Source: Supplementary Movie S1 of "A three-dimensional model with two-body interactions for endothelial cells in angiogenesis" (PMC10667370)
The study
The authors build a three-dimensional mathematical model of sprouting angiogenesis in which each endothelial cell is a spheroid that interacts with others in pairs, and they compare the simulations with cultured cells.

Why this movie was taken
It is the experimental part, used to check the model against real cells. MS-1 cells (an immortalized endothelial line from mouse pancreatic islet microvessels) were mixed into collagen gel and filmed after one day of culture, with no other treatment described. Three panels show the same field: (a) phase contrast; (b) confocal fluorescence of nuclei stained with Syto-16, shown in grey; (c) the same fluorescence with blue, red and green dots marking the nuclear positions of three representative cells in a forming branch, the nuclei having been tracked by hand. Images were taken every 5 min for over 8 h with a 10x objective; no clock is printed, and the file contains repeated frames. Scale bar 20 µm.

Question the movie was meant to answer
How do individual endothelial cells move within a forming branch in three-dimensional culture, and how do their positions relate to one another over time?

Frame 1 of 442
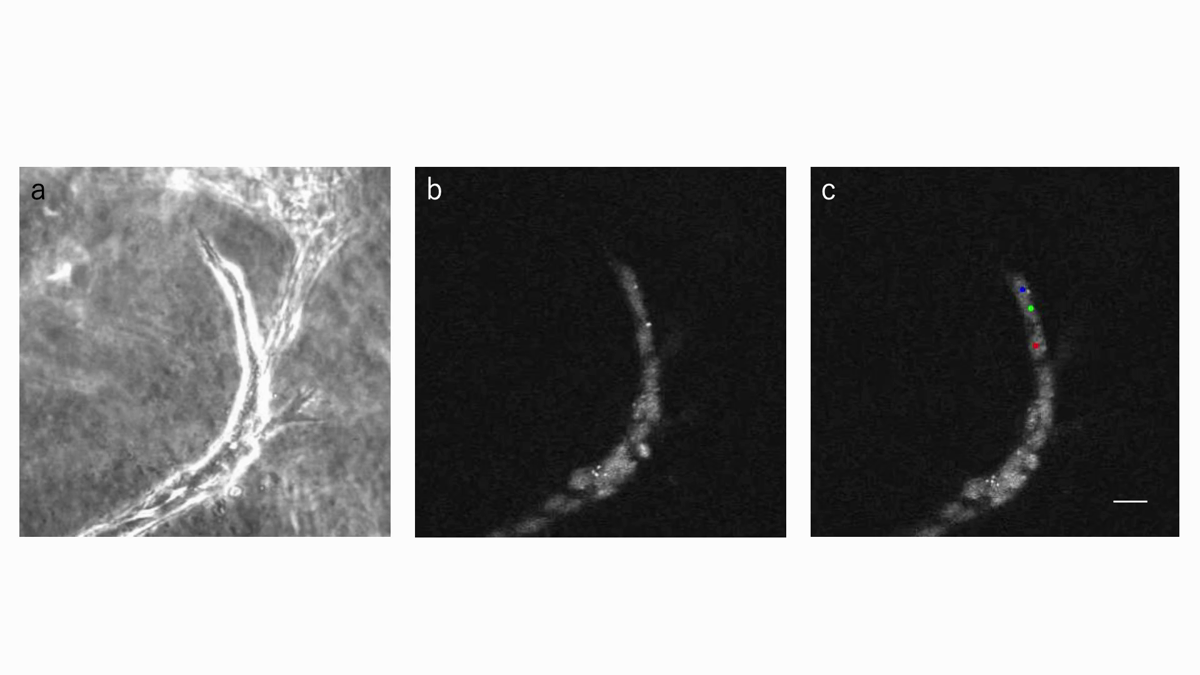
MS-1 endothelial cells embedded in collagen have, after a day of culture, assembled into a multicellular branch, the in vitro counterpart of an angiogenic sprout. In sprouts generally, a leading cell pushes actin-rich protrusions into the matrix, grips collagen through integrins and pulls, while followers stay attached through VE-cadherin junctions and move up behind it. Work in other sprouting systems shows that these positions are not fixed: cells overtake one another, reverse and exchange the tip. The tracking of three Syto-16-stained nuclei tests whether that happens here, and how far each cell's motion depends on its neighbours.

The branch is already established and polarized. Its stalk holds crowded, overlapping nuclei at the bend, thinning to roughly single file toward the free end, where the three tracked nuclei lie in line, the first two about 12 µm apart and the third some 20 µm behind. The thin tip reaches roughly 40 µm beyond the leading nucleus, so that cell is probably probing the gel ahead of its body. Spiky protrusions on the stalk's flank suggest a second site of invasion, and another strand meets the branch but shows little nuclear signal, probably because it lies outside the confocal plane. The bright phase edges do not establish a lumen.

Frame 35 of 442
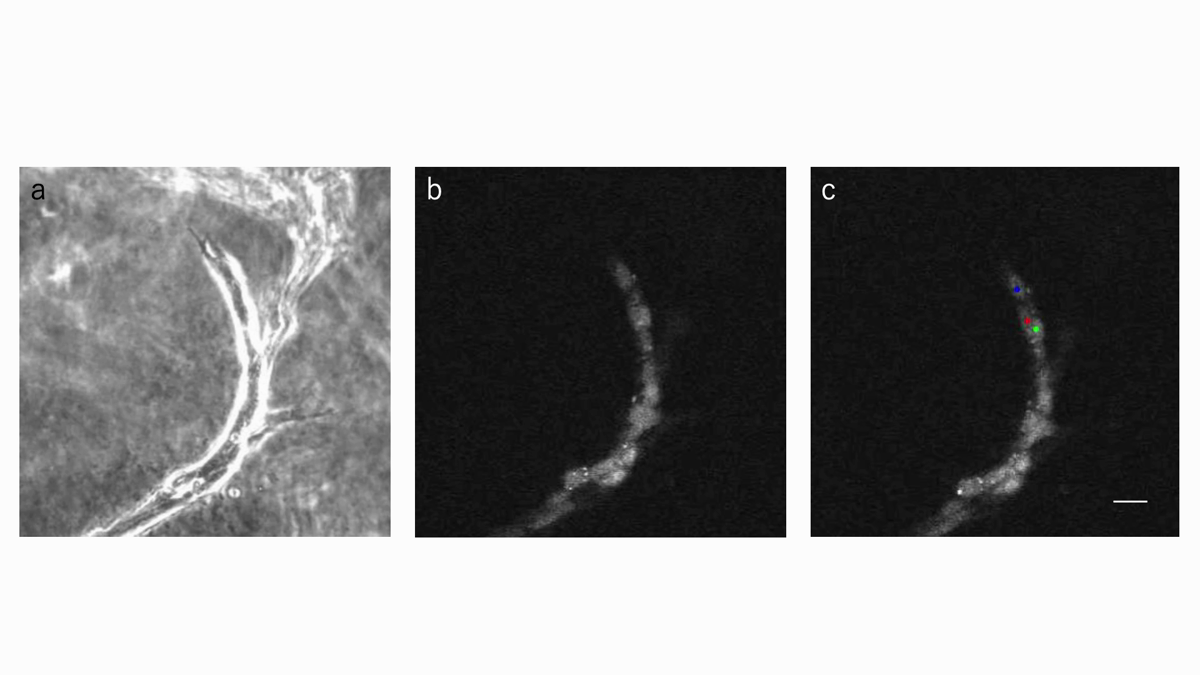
The two follower cells exchange order inside the branch while the leading cell holds its place, so cells here move individually rather than as a towed chain. The third nucleus climbs about 15 µm toward the tip as the second slides back about 12 µm. The exchange comes in a burst: after a small early approach both nuclei sit almost still, then most of the movement falls in the last 15 min, at roughly 40–50 µm/h each. By this frame the third is just ahead, with the two lying obliquely side by side about 7 µm apart. The leading nucleus shifts only a few micrometres and the tip gains little length, so this mixing adds little to elongation.

Passing in so narrow a branch probably requires the cells to slide along one another while remodelling junctions, though nuclei could also shift within long, overlapping cell bodies. The two Syto-16 signals merge as they pass, so their identities rest on the hand tracking. On the stalk's flank, the splayed protrusions have consolidated into one thin, longer process, probably as one adhesion to collagen outlasted the others.

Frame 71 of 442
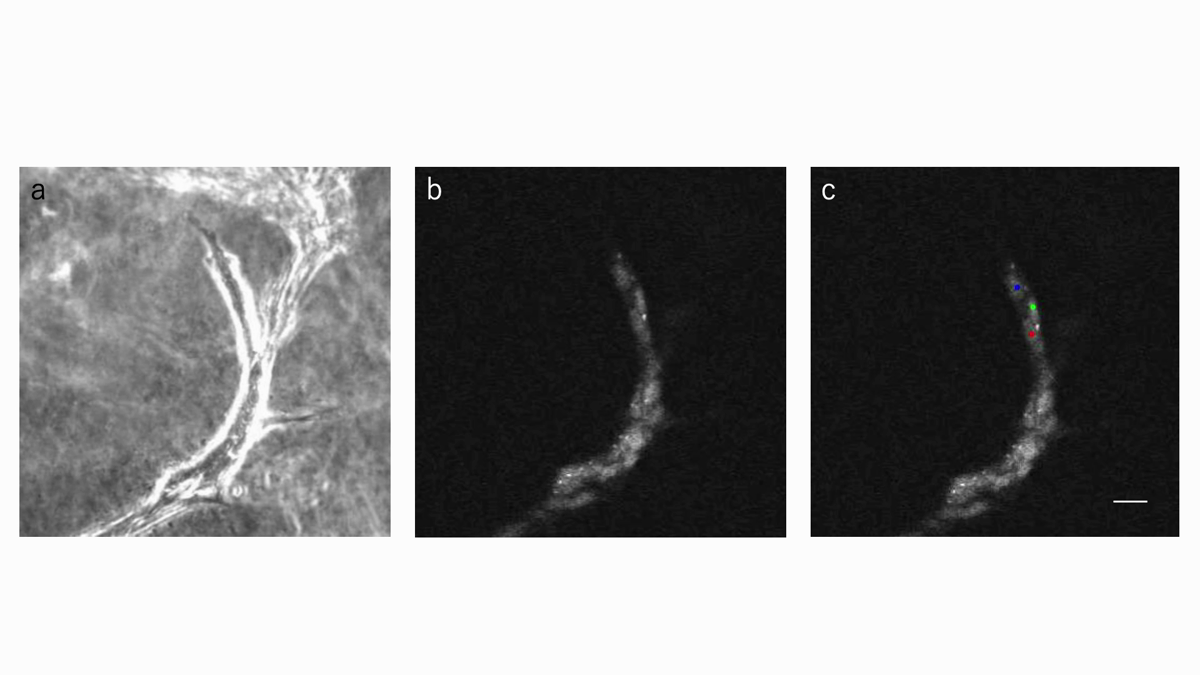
The two followers have exchanged places again, restoring their original order: the overtaking was a reversible shuffle, not a lasting promotion. The exchange first runs on for about 10 min, carrying the nuclei some 12 µm apart in the swapped order; both then reverse, come abreast a little past the middle of the interval, and separate to about 16 µm. Over the interval the nucleus that began second gains about 13 µm and its neighbour drops back about 8 µm, while the leading nucleus hardly moves. The swapped order lasted only about 25 min. The opposing movements argue against pulling by the leader alone. Active crawling along one another, or nuclear shuttling within overlapping cell bodies, remains possible; nuclear tracks cannot separate these.

At the tip, two short prongs give way to one dark process reaching nearly 10 µm farther, while the thicker part behind it draws back slightly. The leading cell is probably exploring the collagen with a thin protrusion without moving its nucleus forward. The flank process persists with little growth, consistent with an anchored protrusion, and no nucleus visibly enters it. Nuclei in the proximal stalk also rearrange, but their crowding prevents individual tracking by eye.

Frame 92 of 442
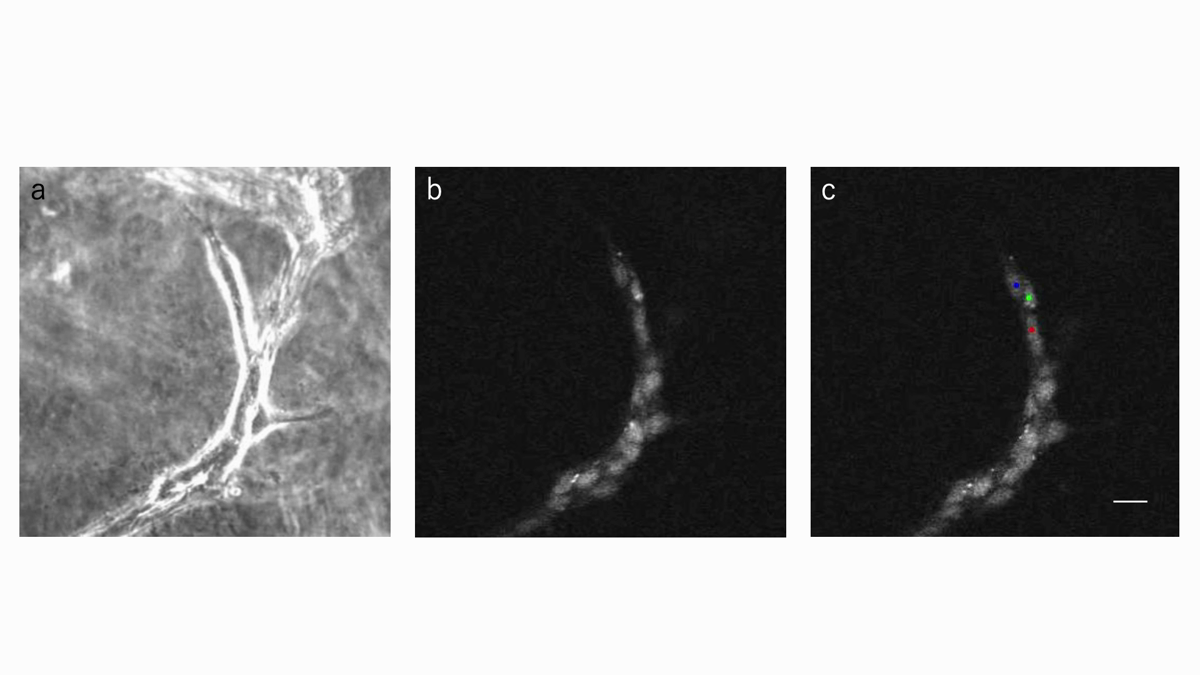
A cell is now moving out of the stalk's flank: Syto-16 signal that earlier only hinted at a bulge resolves into a distinct nucleus at the base of the side process. The base spreads into a broad triangle while the process itself gains little length. This fits a protrusion anchored in collagen first, with actomyosin contraction then drawing the nucleus toward it, and it strengthens the case for a second invasion site. Stalk nuclei also look sharper, so a focal shift may exaggerate the change, but the widened base in phase contrast supports real movement.

In the main branch, the restored order holds. The second cell's nucleus closes on the leader, from about 15 to 10 µm, mostly late in the interval. The third first slips back about 5 µm and then climbs about 8 µm, a small reversal rather than a slow advance, while the leader hardly moves. The front nevertheless extends: the thicker part fills the base of the thin tip process by roughly 5 µm or more, the process reaches about 5 µm farther and faint fluorescence appears along it. The leading cell is therefore lengthening ahead of a nucleus that stays put.

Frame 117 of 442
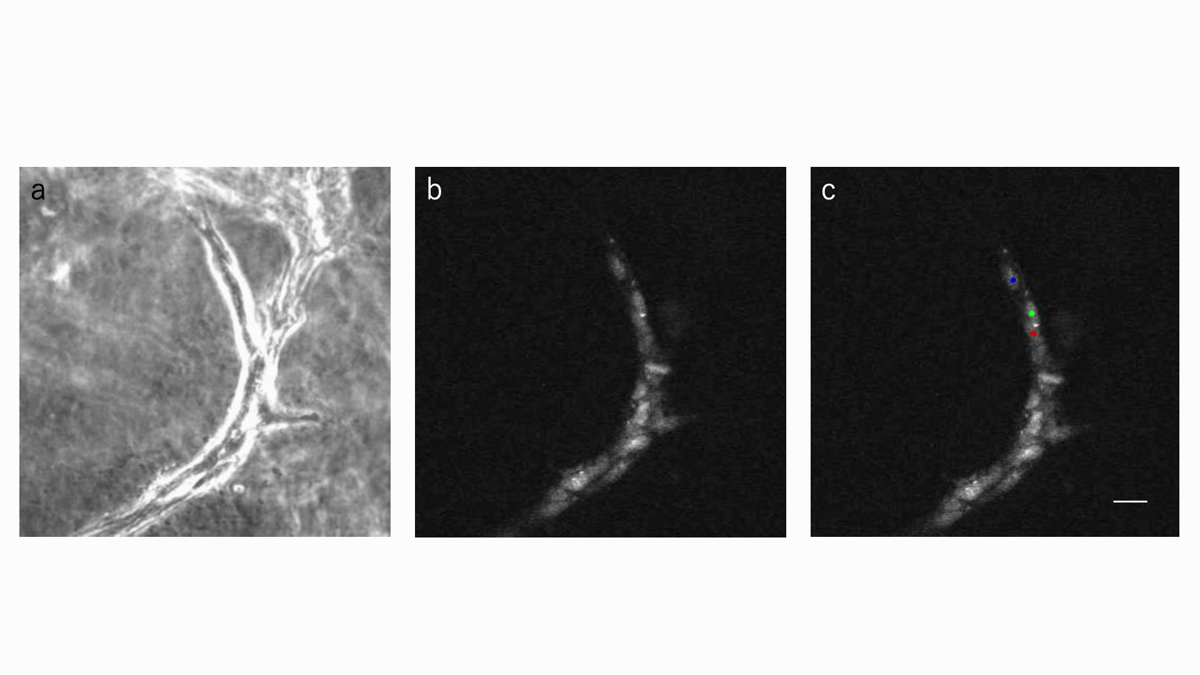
The second cell almost overtakes the leader, then turns back. Early in the interval its nucleus advances another 6 µm until the two lie side by side about 8 µm apart; within some 15–20 min it has slid back about 15 µm, for a net loss near 9 µm. The leader moves forward about 4 µm. The front gap therefore widens to about 22 µm and the second nears the almost stationary third, to about 12 µm. Close contact neither locks neighbours together nor guarantees a swap; U-turns of this kind are described in aortic sprouts [PMC6594931].

A stalk cell just tipward of the side process has probably entered mitosis. Its rounded nucleus is replaced, within about one imaging step, by a bright transverse Syto-16 bar about 14 µm long and 5 µm thick, still unsplit at the end of the interval. This fits condensed chromosomes in a metaphase plate seen edge-on. Lying across the branch, it would put the spindle roughly along the branch axis, so division would add cells lengthwise.

The branch front extends as its thicker part fills the base of the thin process, with fluorescence reaching about 7 µm farther. The flank process shortens and thickens as Syto-16 signal extends into its base.

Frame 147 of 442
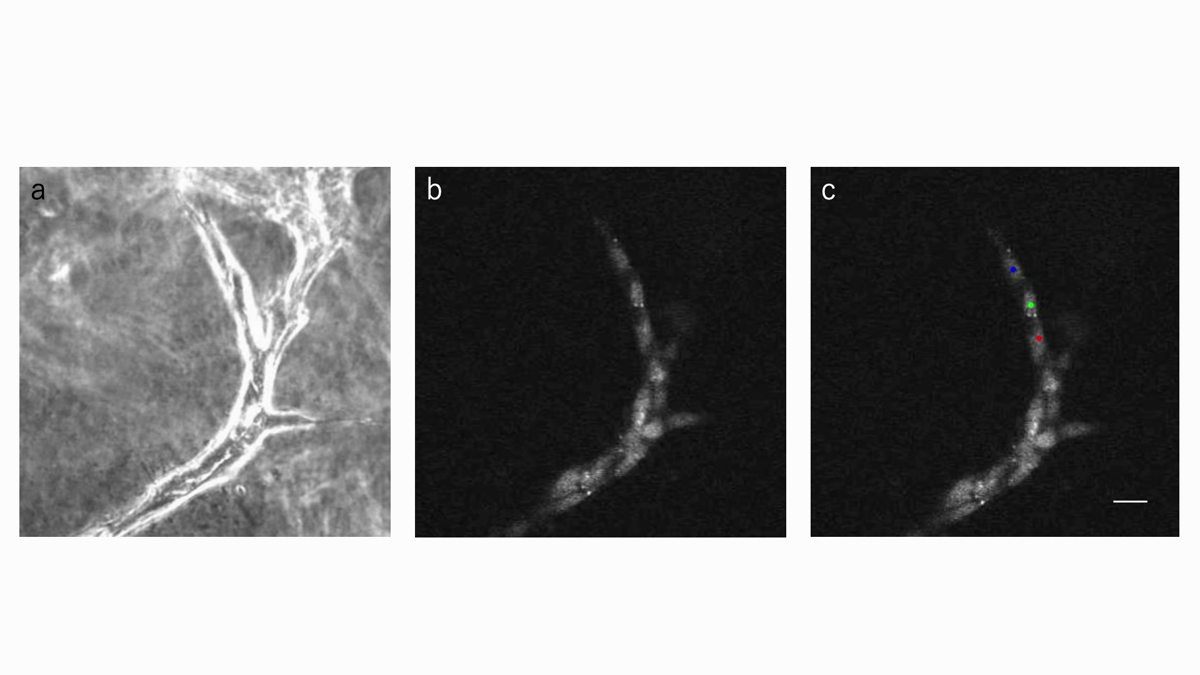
The stalk cell has probably left metaphase. Its transverse Syto-16 plate shortens and thickens for one imaging step, then gives way to a compact bright mass about 6 µm nearer the stalk, with a fainter spot tipward beside the neighbouring strand. These could be two daughters separating, but faint signal lay near there before and the fainter body soon fades, so anaphase is not confirmed. The plate was visible for only 10–15 min.

In the tracked part of the branch, leader and second cell advance by about 5 µm each, holding their spacing near 23 µm, while the third drifts back about 4 µm. The rear gap widens from about 12 to 20 µm, so forward motion is shared by one pair but not transmitted along the whole file. The branch front extends too: its thicker body gains roughly 8 µm as it fills the base of the tip process.

The flank cell is now invading with its nucleus, which travels about 10 µm out along the broadened process while a different, brighter rounded nucleus takes its place at the root. Late in the interval a very thin strand appears tens of micrometres ahead, probably a filopodium, or a collagen fibre aligned by traction. The neighbouring strand's junction with the stalk also opens into a smoother Y, suggesting cell-contact remodelling.

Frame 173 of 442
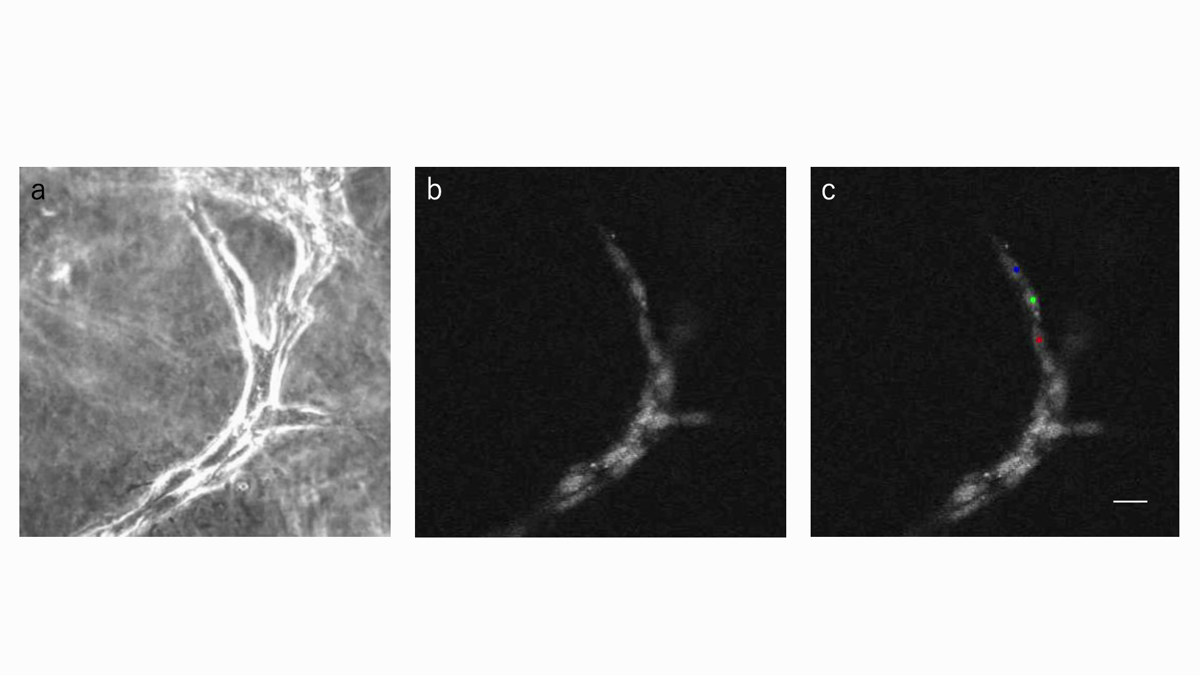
The flank cell has carried its nucleus out of the stalk. The nucleus travels a further 12 µm along the side process, and a dim gap opens between it and the bright nuclei at the root, so it now lies as a separate oval Syto-16 body some 25 µm outside its starting place. The front of the process swells around it, then widens and lengthens. This supports protrusion first, nuclear translocation afterwards. The strand ahead mostly fades, favouring a transient filopodium or a focal shift over a lasting fibre.

The three tracked cells make little net progress and settle into an evenly spaced file. The leader's nucleus surges about 5 µm early, then slips back to where it began; the second gains 2–3 µm and the third barely drifts. The gaps become about 20 and 24 µm. Exchange therefore looks intermittent rather than continuous, though balanced cell-cell forces cannot be distinguished from a lull in crawling.

At the tip, the thicker body fills out to a blunt end while the thin prongs ahead shorten, then it narrows again. The nuclear surge coincides with this filling but is not kept, so nuclear and front movements are only loosely coupled.

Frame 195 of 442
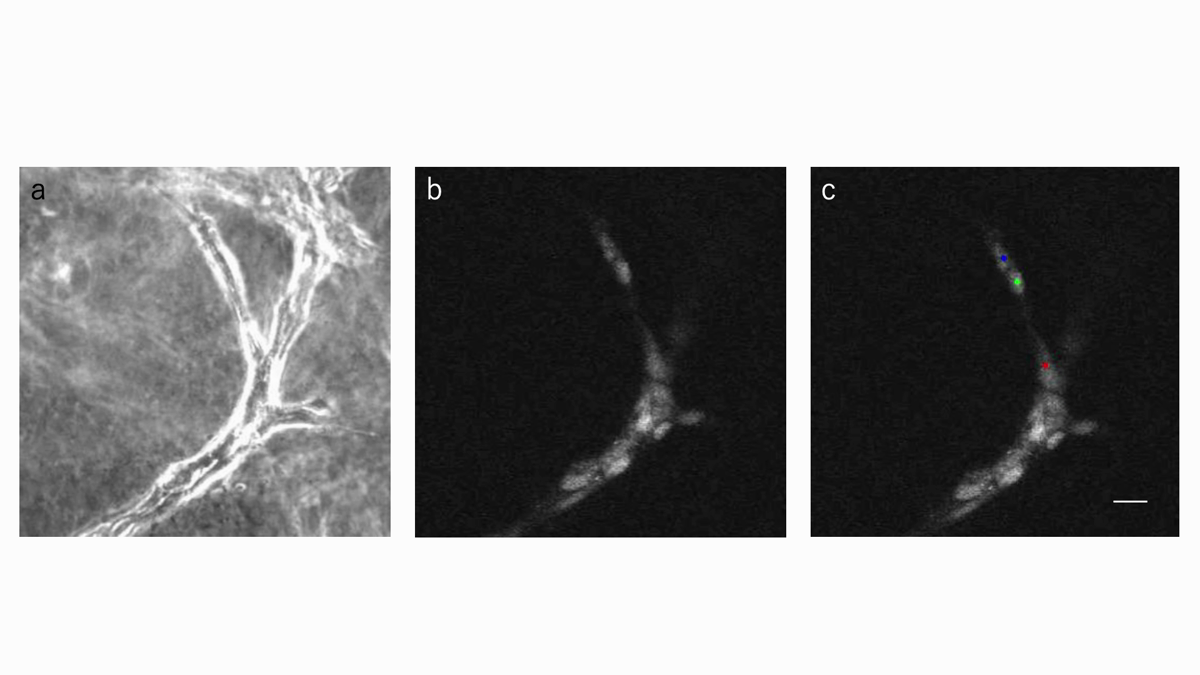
The file of tracked cells splits: the leader and second cell move about 10 and 14 µm toward the tip while the third retreats about 15 µm to the stalk junction. Steady opposing motion stretches the rear gap from about 24 to 51 µm, whereas the front pair closes to about 16 µm. The third is therefore not being towed; it may be regaining contact with stalk cells while the pair crawls into the space the tip process had already explored. The branch gains little length.

The vacated segment narrows to a neck with faint Syto-16 signal, and the junction's rounded crotch sharpens to a V. The branch stays continuous in phase contrast, so thin cell extensions probably still bridge the gap.

The flank process forks at its front. Its nucleus stays well outside the stalk, drifting only 3–4 µm back, and remains separated by a dim gap from another distinct nucleus at the root. Two cells thus appear to be involved at this site, one out in the process and one at its base. The fine strand ahead also returns, so its earlier fading no longer favours a transient filopodium over a lasting fibre drifting through focus.

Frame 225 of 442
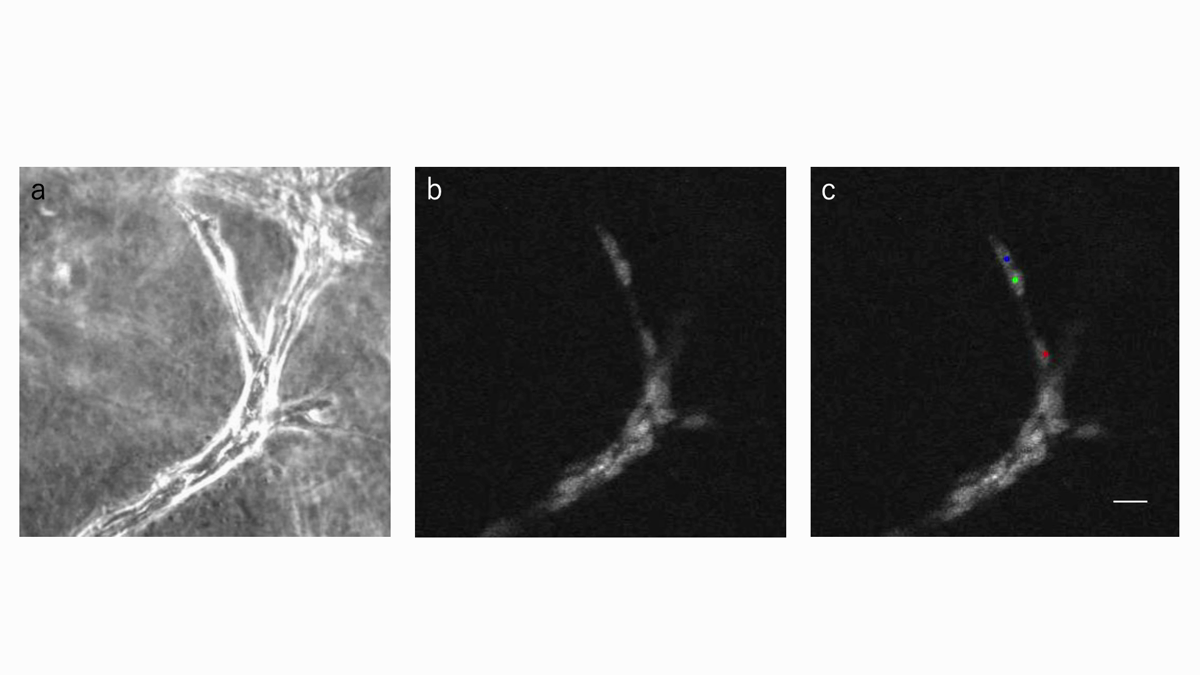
The third cell reverses and re-enters the vacated neck, so its retreat to the stalk was a turnaround rather than a permanent exit. Its nucleus first slips a few micrometres farther back, stretching the rear gap to about 60 µm, pauses, then travels about 9 µm tipward in the second half, ending as an elongated Syto-16 profile partly separate from the stalk mass. The nucleus is probably being squeezed lengthwise in the narrow segment. The rear gap shrinks to about 47 µm.

The leader and second cell gain almost no net ground. Their nuclei close to about 11 µm, then separate slightly as the leader surges about 3 µm and falls back, without swapping. The branch around them bulges and a rounded knob forms near the tip, then shrinks. This suggests transient crowding, with a bleb-like protrusion possible. A bright strand from the neighbouring network reaches toward the tip; it could be an approaching cell process or tensed collagen, and contact is unproven.

The flank process stays forked, a compact bright body appearing between its prongs without clear elongation. Its nucleus swings several micrometres toward the stalk and out again, ending still outside it, so the cell oscillates in place rather than invading farther.

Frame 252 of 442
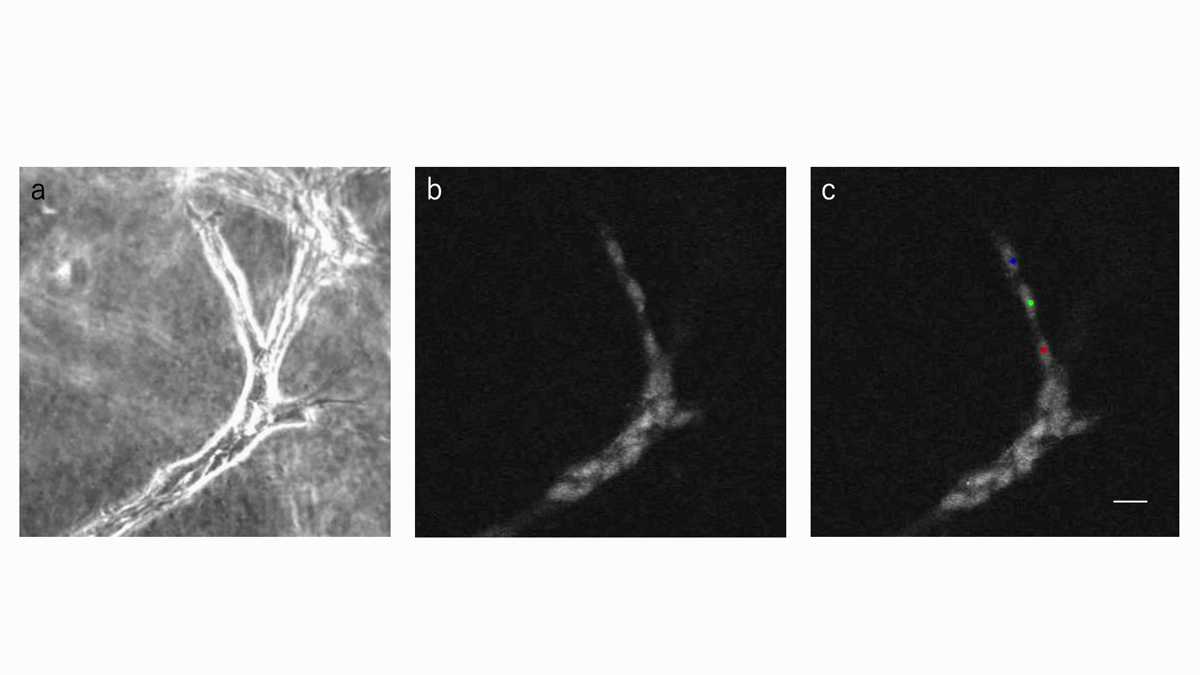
The leader and second cell separate, and the second cell reconnects the front of the file with the rear. Its nucleus slides about 16 µm stalkward, through the interval but faster in the second half, while the leader drifts back only 3–4 µm and the third edges about 3 µm tipward. The front gap widens from about 14 to 27 µm and the rear gap shrinks from 48 to 29 µm, leaving near-even spacing again. This fits release from the earlier crowding, and the branch's bulge smooths as the nuclei spread. Mutual repulsion, tension from the rear or active reversal could each drive this; the tracks do not distinguish them.

The flank cell probably withdraws its body while continuing to explore. Its Syto-16-filled arm shortens by several micrometres and merges with the stalk signal, and the lower fine strand disappears, yet the upper prong draws out into a thin, longer process. The main tip gains no clear length, and the neighbouring strand fades there, so contact remains unproven.

